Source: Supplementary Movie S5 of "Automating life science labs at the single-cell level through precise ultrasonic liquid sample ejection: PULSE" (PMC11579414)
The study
The authors build a device that uses focused sound pulses to eject small drops, each able to carry one cell, onto an open substrate in a programmed array, and test it for cell handling, imaging and sequencing.

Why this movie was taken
It is part of the long-term tracking of single cells in the printed drops. The cells are MCF7 (human breast cancer line, normally adherent). For on-chip incubation the paper describes collagen-coated substrates, drops of about 200 nL covered with water-immiscible FC-40 oil, and a humidity chamber on an inverted microscope. The view is greyscale and looks like transmitted light; no marker is stated for this movie. Two panels, left and right, each show a different nanodrop; the large curved outline is the drop edge. Straight seams in the panels look like image-tile joins. One frame every 0.5 h, 93 frames, so about 46 h if none were dropped. No clock or scale bar is visible in the frames supplied.

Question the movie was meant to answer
How does a single cell in each drop behave over long incubation, in attachment, shape and number, and do the two drops differ?

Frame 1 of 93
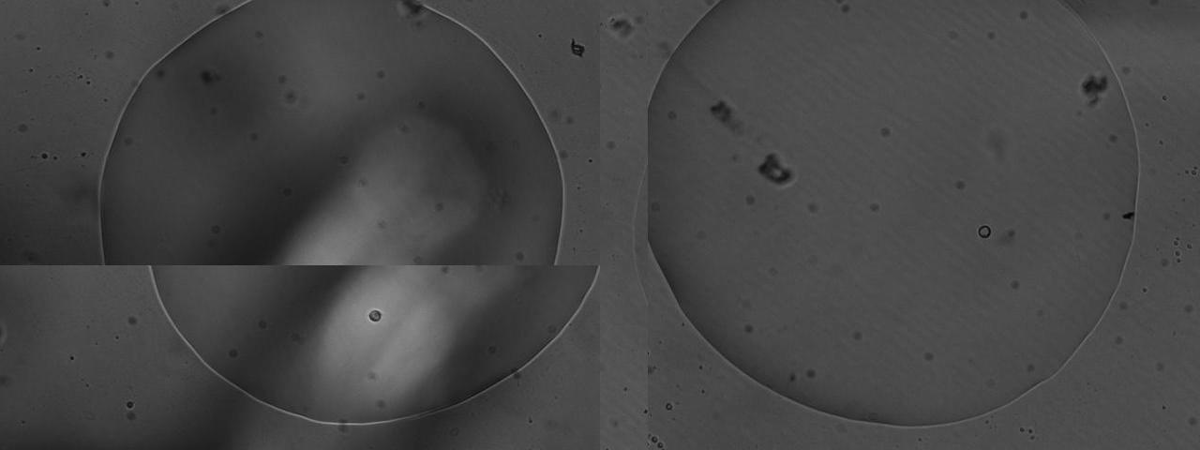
Each drop is a tiny culture chamber holding, apparently, one MCF7 cell, a breast carcinoma line of epithelial origin that normally needs a substrate to grow. At the start both candidate cells are compact and round, with no lamella or protrusion, as expected of cells that were detached to be ejected and have not yet spread. In the left drop the cell has a granular interior inside a sharp, refractile border; in the right drop the single small round body is probably the cell, while the larger dark, irregular clumps look more like debris. Roundness alone cannot tell a loosely settled cell from one already weakly adhering, or prove that it is alive.

In ordinary culture, integrins (mainly α2β1 on collagen) bind the coating, adhesions recruit actin, and the cell flattens over hours. MCF7 usually divides about once every 24 to 40 hours, rounding up to do so. Here about 200 nL of medium must supply the nutrients and take up the waste, while FC-40 limits evaporation and lets oxygen and carbon dioxide through. The experiment asks whether an isolated cell, without neighbours to form E-cadherin junctions, can recover from ejection, attach, spread and divide, and whether the two cells differ.

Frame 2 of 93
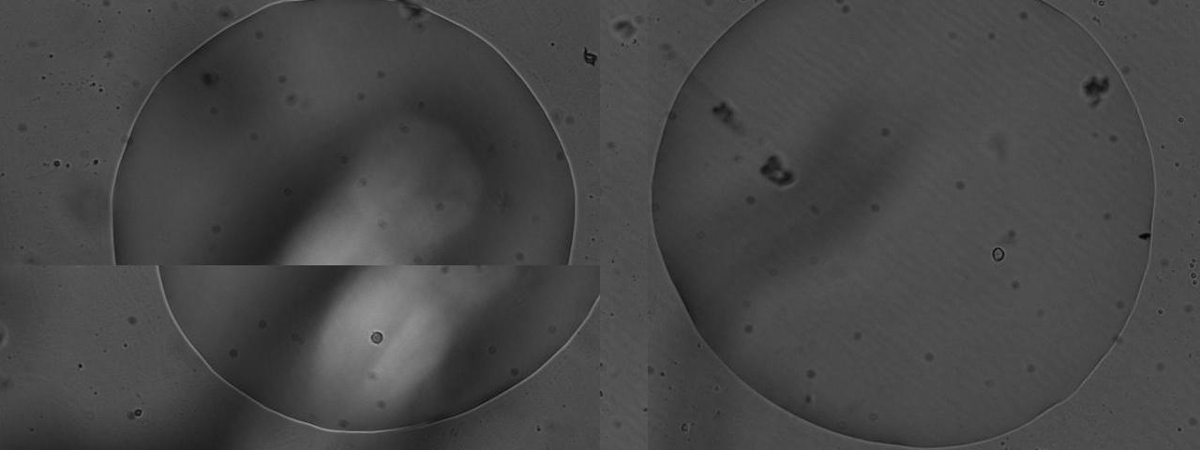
Neither cell has begun to spread after half an hour: both remain compact, without lamella or protrusions, so any integrin contacts with the collagen have not yet produced visible flattening. The cells do differ in how well they hold their place. Both fields shifted as a whole, but the left cell also moved about one and a half cell diameters relative to its drop edge and the particles outside, whereas the right cell kept its position within its drop. The left cell is therefore probably still loosely settled and was carried by flow or rolled, since MCF7 cells crawl slowly and this one shows no leading edge. The right cell may be weakly adherent or simply undisturbed. Its outline looks slightly oval now, too small a change to call spreading.

The dark clumps in the right panel stay put while the drop shifts, so they lie on some other surface and do not share the cell's medium.

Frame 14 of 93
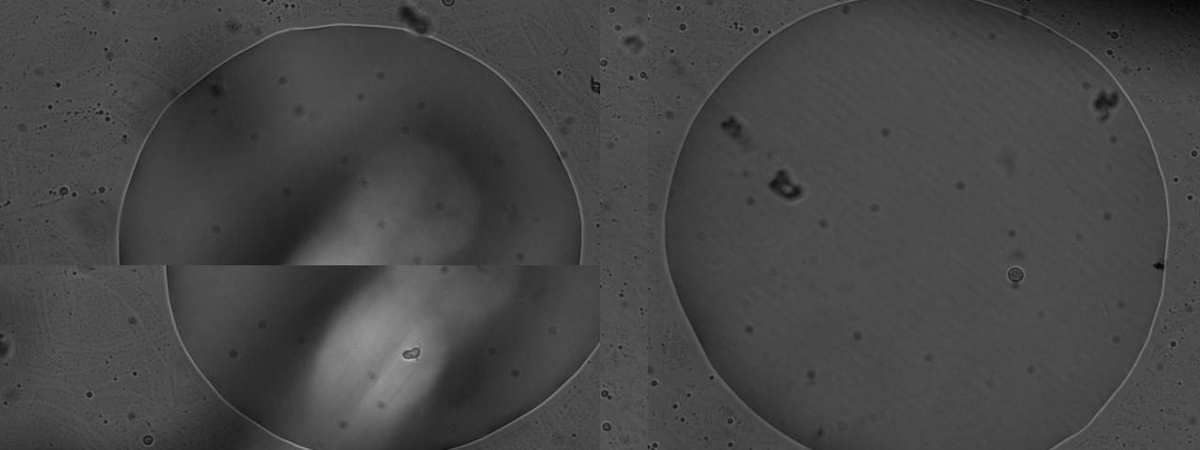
The left cell has divided. It is round at 4.5 h, slightly elongated with a pale band across its middle at 5.0 h, probably separating chromosomes or an early furrow, and two matched, touching lobes with a cleft between them at 5.5 h. The matched halves argue against apoptotic fragmentation. A division this early implies it was ejected late in its cycle, probably in G2, and it divided without first spreading; in one MCF7 time-lapse study, cells that began in G2 divided within 8 h (PMC2747574). Before dividing it drifted about two diameters within its drop, supporting weak attachment. The daughters then stretch: by 6.0 h they form a dumbbell with tapered ends nearly twice the mother's diameter in length, which shortens by 6.5 h and leaves thin tips. This looks like a first, brief adhesion as integrins engage collagen, though surface blebbing remains possible.

The right cell stays single. It drifts by up to about one diameter, is oval at 4 to 5 h and round again from 5.5 h, and its outline has grown by roughly a quarter since 1 h. That suggests a living, growing cell, and the late rounding could be preparation for mitosis.

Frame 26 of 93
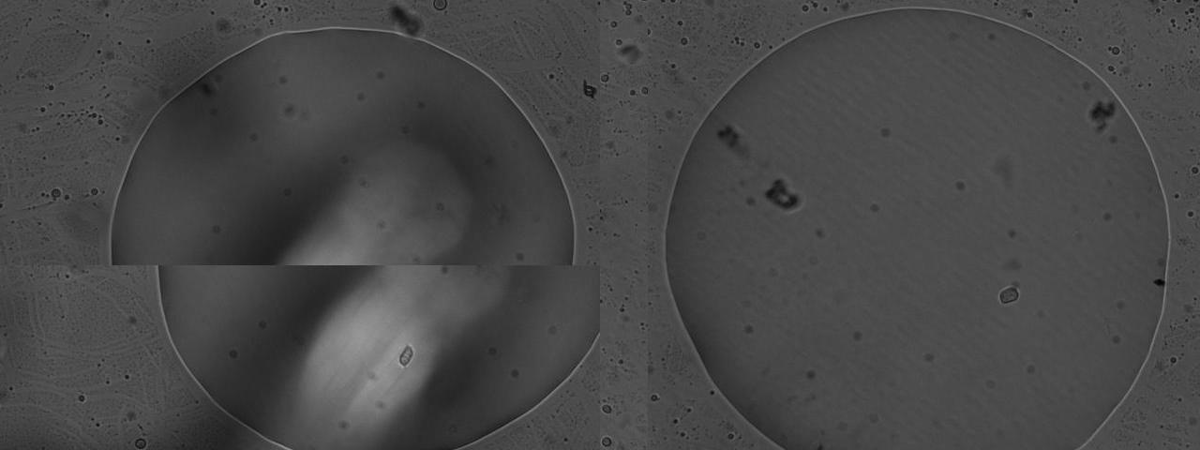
The right cell has now divided too, giving each drop a pair: it is one round cell at 6.5 h and two cap-shaped, similar bodies with a bright gap between them at 7.0 h, about one and a half hours behind the left. This shows it was alive and well advanced in its cycle when ejected. Its change from oval to round an hour before fits mitotic rounding. Furrowing itself fell within one half-hour interval.

Both pairs then become compact. The left daughters turn and draw into a single oval by 7.5 h. The right sisters press together with a clear boundary at 8.0 h and close into a small angular body by 8.5 h, where that boundary is fading. E-cadherin contacts and cortical tension probably hold them together, as in other MCF7 clusters. Both pairs now stay within a few tenths of a cell diameter of their place for hours, unlike the drifting mothers, so some contact with the substrate is likely. The left pair puts out short pointed tips around 10.5 to 11.5 h, but mostly loses them by 12.5 h: probing, perhaps weak adhesion, without lasting spreading.

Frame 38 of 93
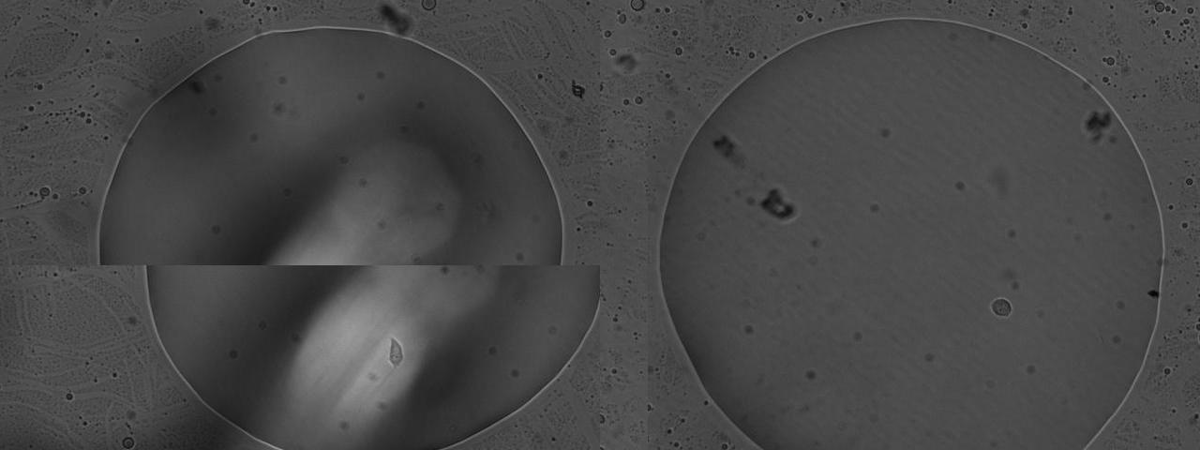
The two drops now diverge: the left daughters are beginning to spread, while the right pair rounds up. From about 14.5 h the left pair draws out from a blunt oval into a spindle with tapered ends. By 17.5 to 18.5 h it is angular and kite-shaped, with a persistent pointed tip and a broader opposite end, and its outline covers about 40 per cent more area than at 12.5 h. Unlike the earlier transient tips, this shape builds over several hours. The pair also keeps its place within its drop, so integrin adhesions on the collagen are probably holding long enough for actin to pull the cell edges outward. The boundary between sisters is not resolved, so I cannot say whether one or both are spreading.

The right pair shortens and widens from an oval, and is nearly circular by 16.5 to 17.5 h, with only small passing corners and an outline about a tenth larger. Compaction by sister contacts and cortical tension, with little pull from the substrate, is the likeliest reading. An end-on doublet or re-fused sisters would look similar. It too holds its position, so staying put does not itself prove adhesion. Neither drop shows a further division.

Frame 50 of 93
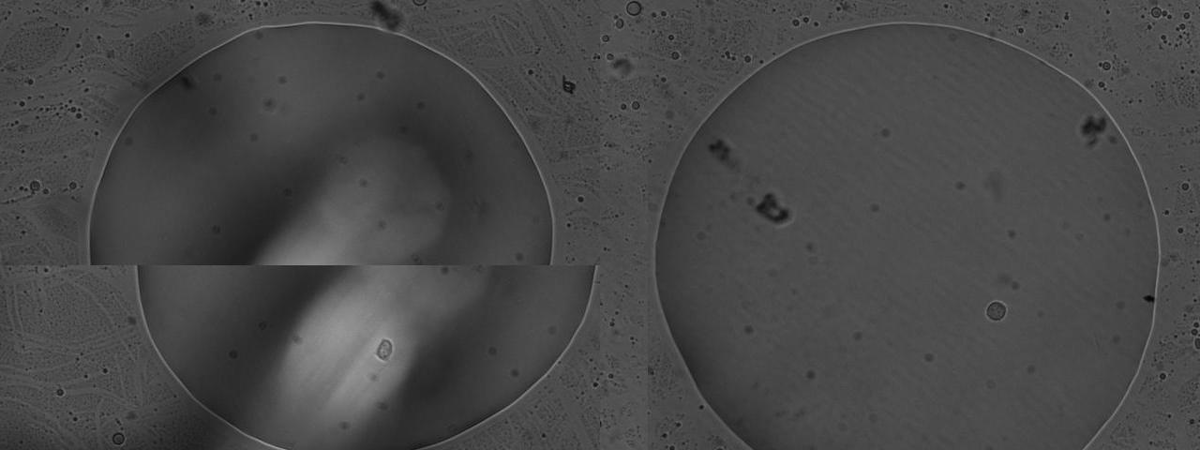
The left daughters redistribute their spread area instead of lengthening further. They withdraw their long tip between 18.5 and 20.5 h, become a blunt, many-cornered body that re-forms only short corners around 21.5 to 22.5 h, and end as a wider oval. The pair shortens by about a fifth but widens by about a quarter, so it covers nearly the same area as the kite shape and clearly more than at 12.5 h. The tip is lost, but the earlier gain in contact area largely is not; actomyosin tension and sister contact probably round the outline while adhesions persist. From about 20.5 h two pale discs with dark centres lie end to end inside, probably the sister nuclei with nucleoli, visible because the body has thinned. So the two sisters lie side by side on the substrate.

The right pair stays mostly round, but becomes oval and slightly pointed at about 22 to 23.5 h, then rounds up again by 24.5 h. That suggests a still-active cortex, though turning of the pair would look similar.

Neither drop's outline shrinks measurably, giving no sign of strong evaporation. No further division appears, unsurprising 17 to 19 h after the first.

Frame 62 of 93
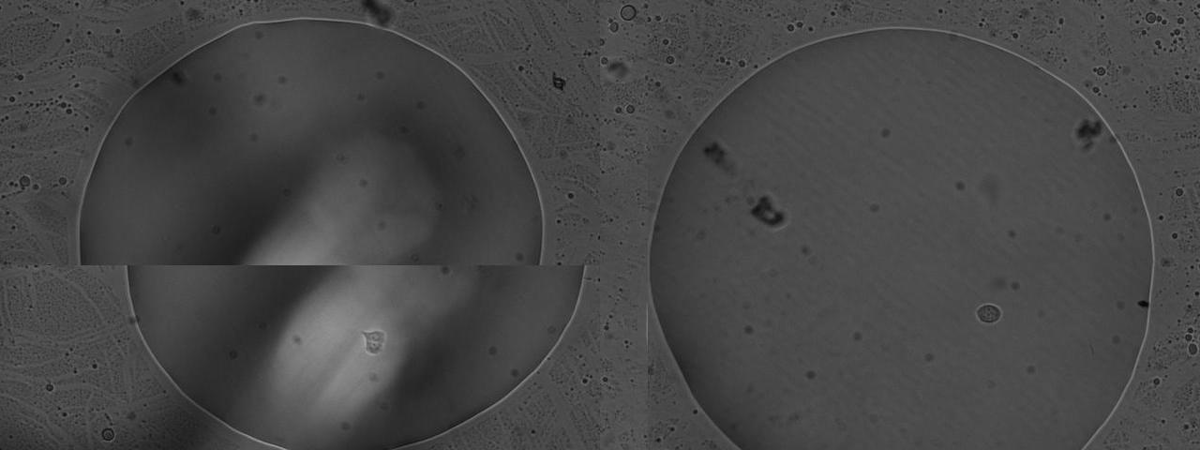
The left daughters keep spreading slowly while they send out another protrusion. The pair alternates between oval and square-cornered until about 27.5 h, then squares off, raises a pointed corner at 29.5 h and draws it into a sharp tip by 30.5 h. Meanwhile the body widens by about a third and its outline gains more than a third in area since 24.5 h, with a fainter rim, as expected of cells that flatten. The two presumed sister nuclei stay visible, one behind the other. It hardly moves within its drop. Probably a few integrin adhesions at the corners hold against actomyosin tension, and actin polymerisation, likely Rac-driven, pushes out the tip. Renewed protrusion and flattening a day after division argue against terminal stress as the reason for the last tip's retraction.

The right pair is oval from about 26 h and stays so to the end of this interval, longer than its earlier brief elongation, though the long axis turns at first. Its outline grows by about 15 per cent, but the rim stays sharp and no protrusion forms. Growth, or sisters settling side by side, would fit; flattening onto collagen is not shown.

Neither pair visibly divides, and neither drop measurably shrinks.

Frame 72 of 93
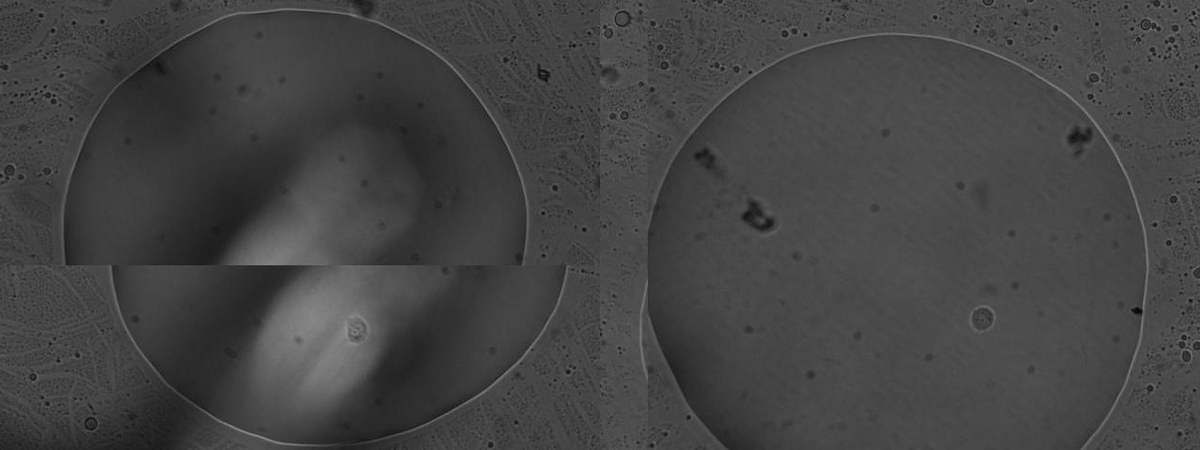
The left daughters lose their sharp tip but go on flattening. The tip is already withdrawn by 31.5 h; the pair becomes a blunt polygon with small, shifting corners, then from about 34 h a broad D shape with one straight flank. Its outline is about a tenth larger than at 30.5 h and more than half larger than at 24.5 h, and its rim keeps fading, so the body is thinner. The presumed sister nuclei swing from one behind the other to an oblique pair, so the sisters shift past each other while the pair holds its place. Integrin contacts therefore probably survive and spread under the body, even though single protrusions do not last.

The right pair gives up its oval and is nearly circular by about 34 h, without protrusions. Its short axis widens while the long axis stays about the same, so its area grows by about 17 per cent. Its rim begins to fade only after about 34 h while the drop edge stays sharp, the first hint of flattening.

Neither pair visibly divides some 29 to 30 h after the first mitoses. In one MCF7 time-lapse study a second division followed about 20 h after the first (PMC2747574), so cycling here may already be slow. Neither drop measurably shrinks.

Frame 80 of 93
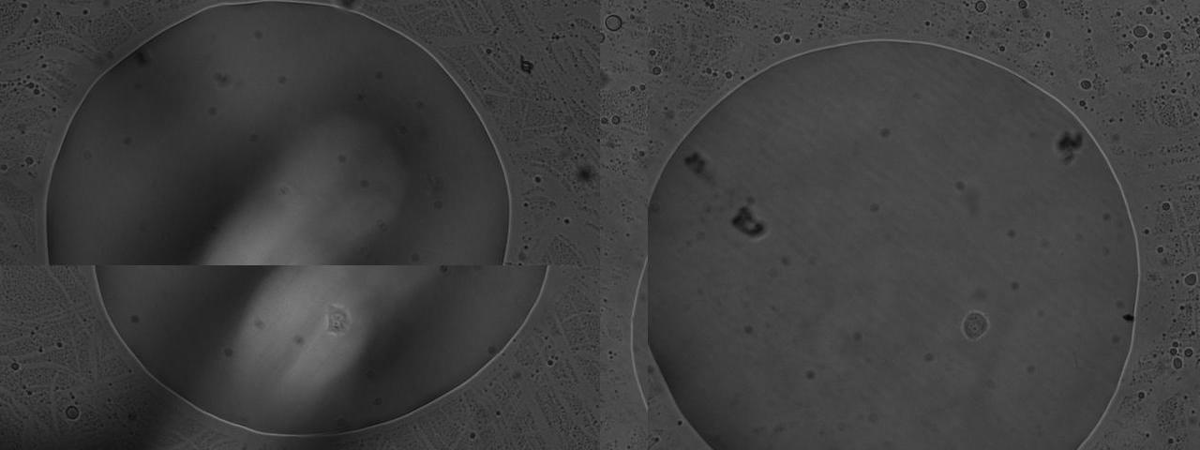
The left daughters start a further round of protrusion, and now one side looks anchored. From 36 h two pointed corners grow at the ends of the flank that was already straight, and they are held with a straight to slightly concave edge between them through 39.5 h, while the opposite side stays rounded. An edge bowed inward between fixed points is typical of adherent cells: integrin adhesions probably pin the corners while actomyosin pulls the free edge inward. This strengthens the case for local adhesions, and the pair still keeps its place in its drop. The body lengthens slightly but hardly widens further, so most of its flattening came before.

The right pair is pointed at one end around 37 to 38 h, then smooth and near-round again by 39.5 h. Its outline grows by a fifth in these four hours, faster than before, while its rim fades by about a third and dark granules become clearer inside. The drop edge and nearby particles barely change, so focus does not account for it. The pair is probably beginning to flatten evenly onto the collagen, without protrusions; swelling is the main alternative.

Neither pair visibly divides, about 34 h (left) and 33 h (right) after mitosis, so slowed cycling is becoming plausible.

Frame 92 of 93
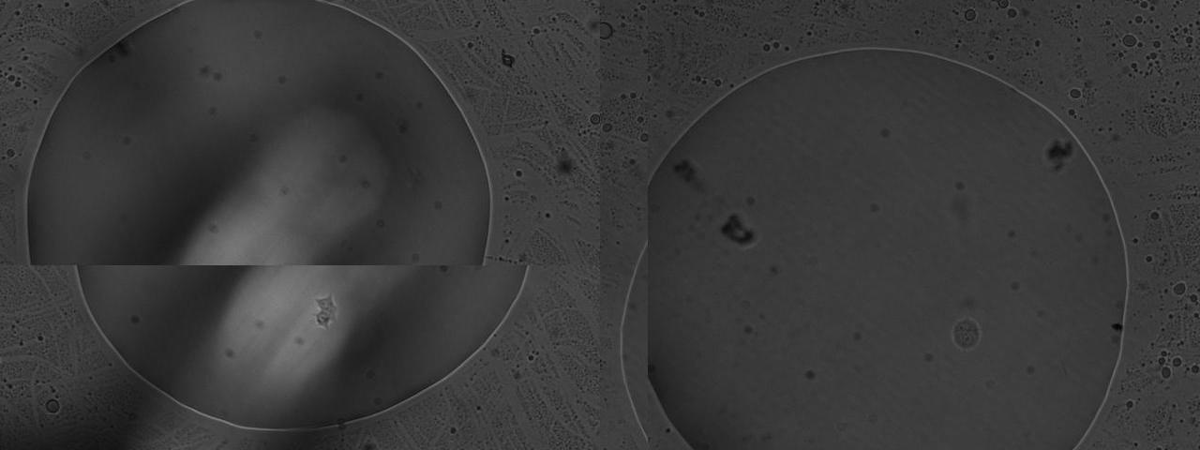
The left daughters contract and then pull against several anchor points at once. Between 40 and 41 h the pair draws in by about a quarter of its area and its rim sharpens, so it has briefly thickened, probably by actomyosin contraction. One pinned corner stays as a sharp tip to about 43.5 h. A waist appears by 41.5 h, with one presumed nucleus on each side, so the two lobes are probably the sisters, each pulling on the collagen. Further corners form from 43 h, and at 45.5 h the pair is star-shaped, with concave edges between points, its lost area largely recovered. Integrin adhesions probably hold the points. Both lobes keep or regain corners, so mitotic rounding is unlikely.

The right pair shows passing corners at 41 to 42 h, then is round again, and its outline grows by another quarter. Its rim fades by about another third, only partly explained by a dimmer lamp. Slow, even flattening onto the substrate fits best.

Neither pair clearly divides again, about 40 h (left) and 39 h (right) after mitosis, so slowed cycling or arrest is more plausible, perhaps from late anchorage or limited medium. The drops share one early division but differ in how the pair spreads. Neither measurably shrinks.

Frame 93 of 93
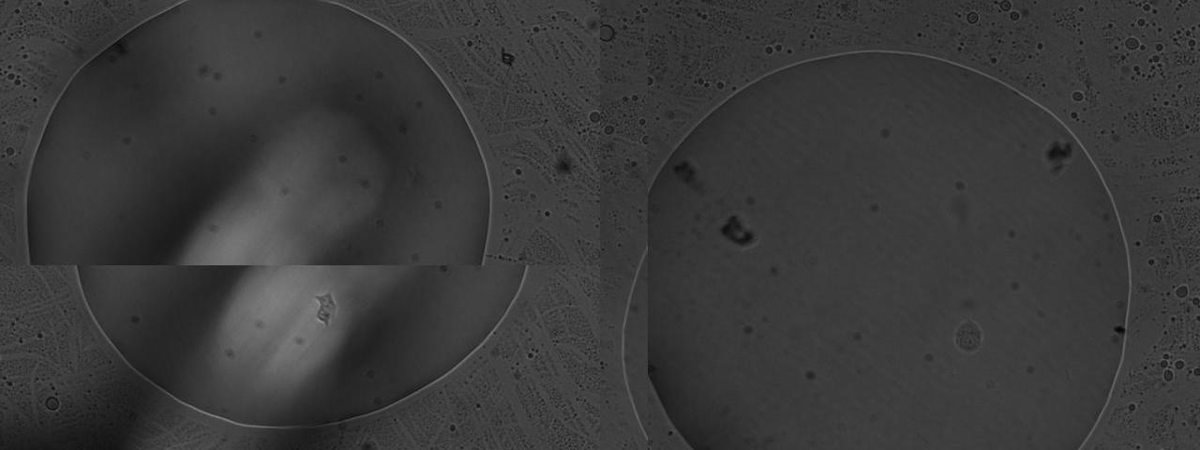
The left daughters keep their anchored, many-pointed form through the last half hour while continuing to remodel it. The notched waist between the two lobes becomes less marked, the lower part narrows to a tip, and several corners remain, with a deep concave edge along one flank. The pair hardly moves within its drop, so integrin adhesions probably still hold the corners while actin rebuilds the edges between them. The sisters have not separated; E-cadherin contacts or a changed overlap could explain the softer waist.

The right pair remains rounded, without protrusions, with a granular interior and a faint rim. Its outline now covers about three times the area of the round mother just before division. As a sphere it would hold more than five times her volume, far beyond ordinary growth of two daughters, so it has probably flattened evenly against the collagen. Swelling cannot be excluded without a measure of height.

Neither pair shows another division by about 46 h. Each drop thus supported one division and persisting cells. Substrate engagement is clear on the left and likely, though later and without corners, on the right. Slow cycling and arrest cannot be told apart at this endpoint.

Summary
Each drop works as a sealed culture chamber: the cell lives on the enclosed medium and must anchor to the collagen through integrins before actin can spread it. Both MCF7 cells began single and round and drifted within their drops. Without visible spreading, the left cell divided at about 5.0 to 5.5 h and the right between 6.5 and 7.0 h, so both were probably late in their cycle when ejected. Each pair then compacted, probably through E-cadherin contacts and cortical tension, and kept its place. The left pair extended and withdrew protrusions repeatedly (kite shape by 17.5 to 18.5 h, sharp tip at 30.5 h), but under these its outline grew from about 12 h to 36 h to roughly twice its area and its rim faded, so it flattened. It held pinned corners from 36 h, contracted at about 40 to 41 h and became star-shaped by 45.5 h, with concave edges suggesting actomyosin pulling between adhesions. The right pair stayed mainly round. It grew slowly to about 34 h, then widened faster with a fading rim, probably flattening late and evenly. No second division was evident by about 46 h, and neither drop measurably shrank.

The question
The movie answers the question fairly well. Number is fairly clear: each cell divides once early (left by frame 12, right by frame 15), with no further division evident to frame 93. Two presumed nuclei stay visible in the left pair from about frame 42; nuclei in the right pair cannot be counted. The drops differ in the shape and timing of attachment. The left pair spreads from about frame 30 with corners and concave edges. The right pair stays a compact, spheroid-like body until about frame 68, then probably flattens as a disc. Attachment is inferred from shape, area and rim on the left, and from area and rim alone on the right. Two drops cannot show whether the difference comes from the cells, the coating or the drops.

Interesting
First, both cells divide within about two hours of each other, then not again for about 39 to 41 h. In one MCF7 time-lapse study, cells that began in G2 divided within 8 h and again at 22 to 30 h (PMC2747574). Both cells here may have been ejected in G2, followed by slow cycling or arrest from late anchorage or limited medium. The timing is fairly sure, the cause is not. A FUCCI reporter and varied drop volume or collagen density would test it.

Second, the left pair gains area steadily while its single protrusions come and go. Adhesions may mature slowly under the body, perhaps as the cells deposit their own matrix. I am fairly sure of the area trend to 36 h, less of the mechanism. Paxillin and actin reporters, fibronectin staining and integrin blocking could test it.

Third, the right pair's outline grows about 2.7-fold between 9 h and 46 h, and its rim contrast falls to about a third, mostly after 34 h, while the drop edge loses only about a fifth. A sphere that wide would need over five times the mother's volume, so late flattening of a compact doublet is the likeliest reading. Swelling or re-fused sisters remain possible. Nuclear and membrane dyes with confocal height and volume measurements would separate these, and a viability dye would check its health.

